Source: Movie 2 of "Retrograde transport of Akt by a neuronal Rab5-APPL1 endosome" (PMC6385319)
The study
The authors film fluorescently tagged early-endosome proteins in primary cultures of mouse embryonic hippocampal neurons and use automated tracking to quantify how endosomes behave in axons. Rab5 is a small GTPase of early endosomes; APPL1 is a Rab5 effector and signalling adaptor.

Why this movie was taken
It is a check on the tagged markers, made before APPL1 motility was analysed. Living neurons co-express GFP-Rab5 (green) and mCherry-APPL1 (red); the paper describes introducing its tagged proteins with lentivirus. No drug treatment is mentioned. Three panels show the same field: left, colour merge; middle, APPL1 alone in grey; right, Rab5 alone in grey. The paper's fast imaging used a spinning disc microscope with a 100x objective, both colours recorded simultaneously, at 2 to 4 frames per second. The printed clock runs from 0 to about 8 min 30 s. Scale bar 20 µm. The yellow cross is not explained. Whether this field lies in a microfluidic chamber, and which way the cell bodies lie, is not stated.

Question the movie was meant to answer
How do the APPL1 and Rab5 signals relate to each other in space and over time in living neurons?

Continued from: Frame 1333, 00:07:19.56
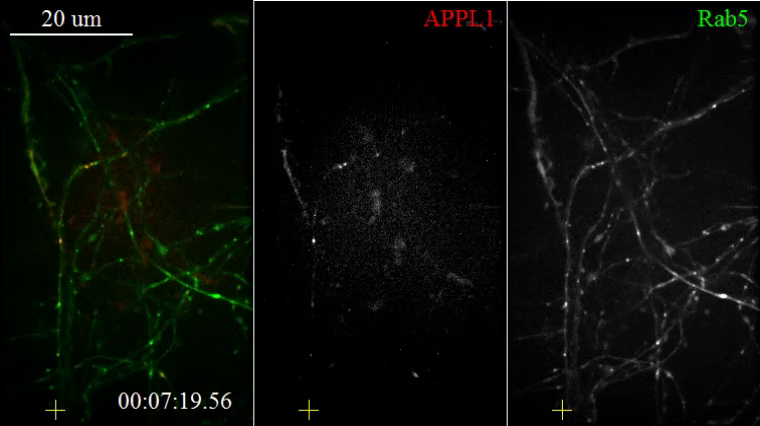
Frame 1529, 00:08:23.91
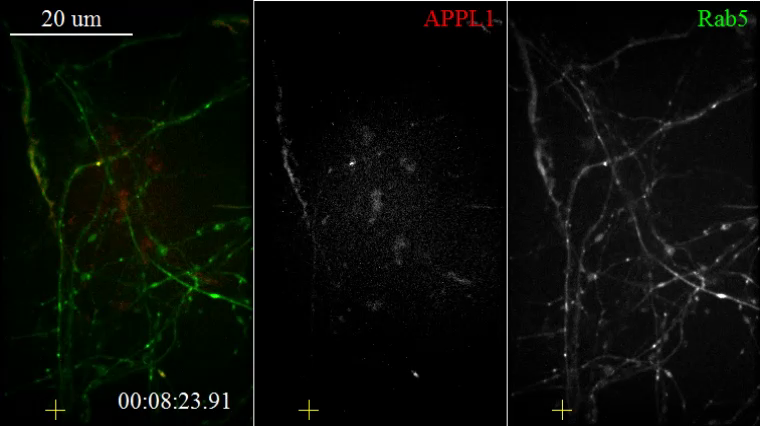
The sharply bent neurite's bright APPL1 endosome joins the residents of the bend. It covers about 10 µm by 7:43, passing the convergence and peaking near 0.6 µm/s, then creeps at only about 0.1 µm/s as it closes on them. The motors have probably become intermittent or are hindered by crowding. At about 8:02 a resident carrying both proteins slips back more than 1 µm to meet it. Two APPL1 peaks then nearly touch, and from about 8:08 one compact, bright spot remains, which advances about 2 µm more by 8:24.

Rab5 changes in parallel: the retreating resident brings bright Rab5 onto the APPL1 spot, while a second Rab5 peak stays about 1.5 µm ahead until the spot reaches it near 8:24. This is the best candidate yet for merging, though unresolved clustering is equally possible, some residents may have left, and the crossing neurite may add Rab5.

The straight stretch is left with only faint APPL1, so bright traffic has lapsed for now. At the lower right, the shared endosome still holds both proteins in place.

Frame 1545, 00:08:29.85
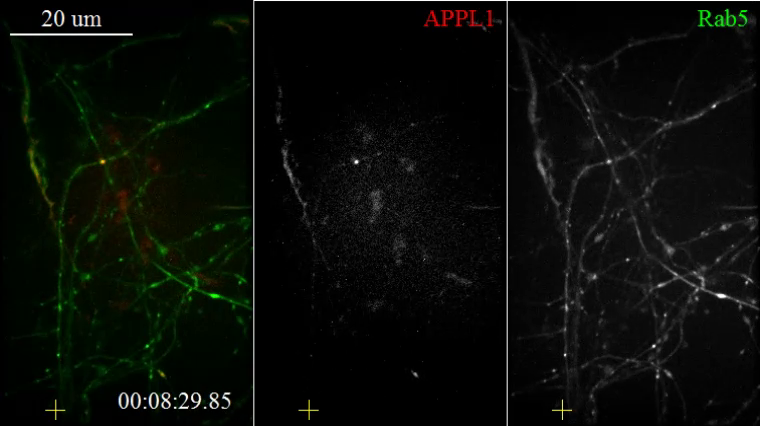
The bend's bright endosome, or tight cluster, creeps onward and nearly halts, with APPL1 and Rab5 still together. It advances about 0.7 µm in six seconds, mostly before 8:27, reaching the Rab5-rich crossing neurite. Both signals shift together, and Rab5 does not brighten at the crossing, so the crossing neurite alone is unlikely to explain the overlap. A shared, moving carrier is therefore the better reading. Its APPL1 outline goes from slightly elongated to compact and round, which would fit membranes coalescing or drawing closer, but neighbours closer than the microscope can resolve, or a small focus change, would look the same. Fusion remains unproven.

No new bright APPL1 carrier enters the straight stretch, and the lower-right endosome keeps both proteins in place. Across the movie, APPL1 and Rab5 share many endosomes, both moving and resting, but their ratio varies widely. Even APPL1-dominant carriers usually bring some Rab5, and many pass or meet Rab5-bright endosomes without lasting association.

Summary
These neurons carry APPL1 and Rab5 on early endosomes that alternate between waiting and running, probably as microtubule motors engage and stall. At the lower right, one endosome bearing both proteins can be followed almost throughout. It reversed direction before 0:33, implying opposing motors, ran about 10 µm one way by 1:34, returned after 2:32, and shuttled on.

The sharply bent neurite moved APPL1 endosomes mostly one way, with runs commonly near 1 µm/s and occasionally about 2. Some passed resting Rab5-bright endosomes (3:18). Carriers queued by 3:51, dispersed by 4:07, and paused repeatedly near the convergence with the swollen neurite. The one-way bias was not absolute: Rab5-bright endosomes backed up toward incoming APPL1-rich ones (2:38–2:52, 6:14–6:24, about 8:02), and an APPL1 carrier reversed between 5:37 and 6:15.

Several bright spots separated again after meeting, so overlap did not mean fusion. After about 8:08, one compact spot with both proteins crept past the bend; fusion there is possible but unproven. By 8:30 the straight stretch had little APPL1 but kept Rab5 puncta. Bleaching dimmed the diffuse APPL1, but the bend's spot stayed bright, so the traffic itself had also lapsed.

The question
APPL1 and Rab5 share many endosomes, both moving and resting. The lower-right carrier keeps both through reversals (0:13–0:33) and its long run (1:08–1:34). On the bent neurite, a bright Rab5 punctum travels some 13 µm with APPL1 (2:25–2:50), and another pair leaves the convergence together at about 1.6 µm/s (5:23–5:28). Weaker Rab5 accompanies most other APPL1 carriers, so the ratio varies more than the presence.

Association is neither complete nor constant. At 3:18 an APPL1-rich carrier sits beyond the Rab5-bright endosome it passed. When the queue dispersed, most Rab5 stayed and most APPL1 left. The lower-right shared endosome lost roughly half its APPL1 signal from about 3:35 while Rab5 stayed bright, the best candidate for APPL1 loss, although focus and display limits leave it uncertain. Uneven expression, diffuse Rab5, crossing neurites and limited resolution prevent a reliable colocalised fraction.

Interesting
1. Rab5-bright endosomes backed up to meet APPL1-rich ones, and after two meetings (4:00, 6:56) Rab5 stayed and APPL1 left. In other cells, collisions with EEA1 endosomes promote loss of APPL1 and gain of EEA1 [PMC10397212], so contacts like these might be where maturation occurs. Confidence is high that the meetings happened, low about exchange. Adding an EEA1 or PI3P marker and endogenously tagged proteins would test it.

2. Carriers paused repeatedly near the convergence, suggesting microtubule ends, crowding or a contact site. Confidence is moderate that pauses recur there, low about the cause, since others passed and stalls occurred elsewhere. Mapping pauses against microtubule-end markers, followed by electron microscopy of the site, would help.

3. The swollen neurite's APPL1 was punctate early but more continuous by 8:30, and looped side projections, clearest after about 6:40, appeared in both channels. This could be membrane protrusion or branching, but a focus shift could reveal structures already there. Confidence is moderate that the outline changed, low about why. Z-stacks with a membrane marker and a cytosolic fill, at lower light doses, would separate these.

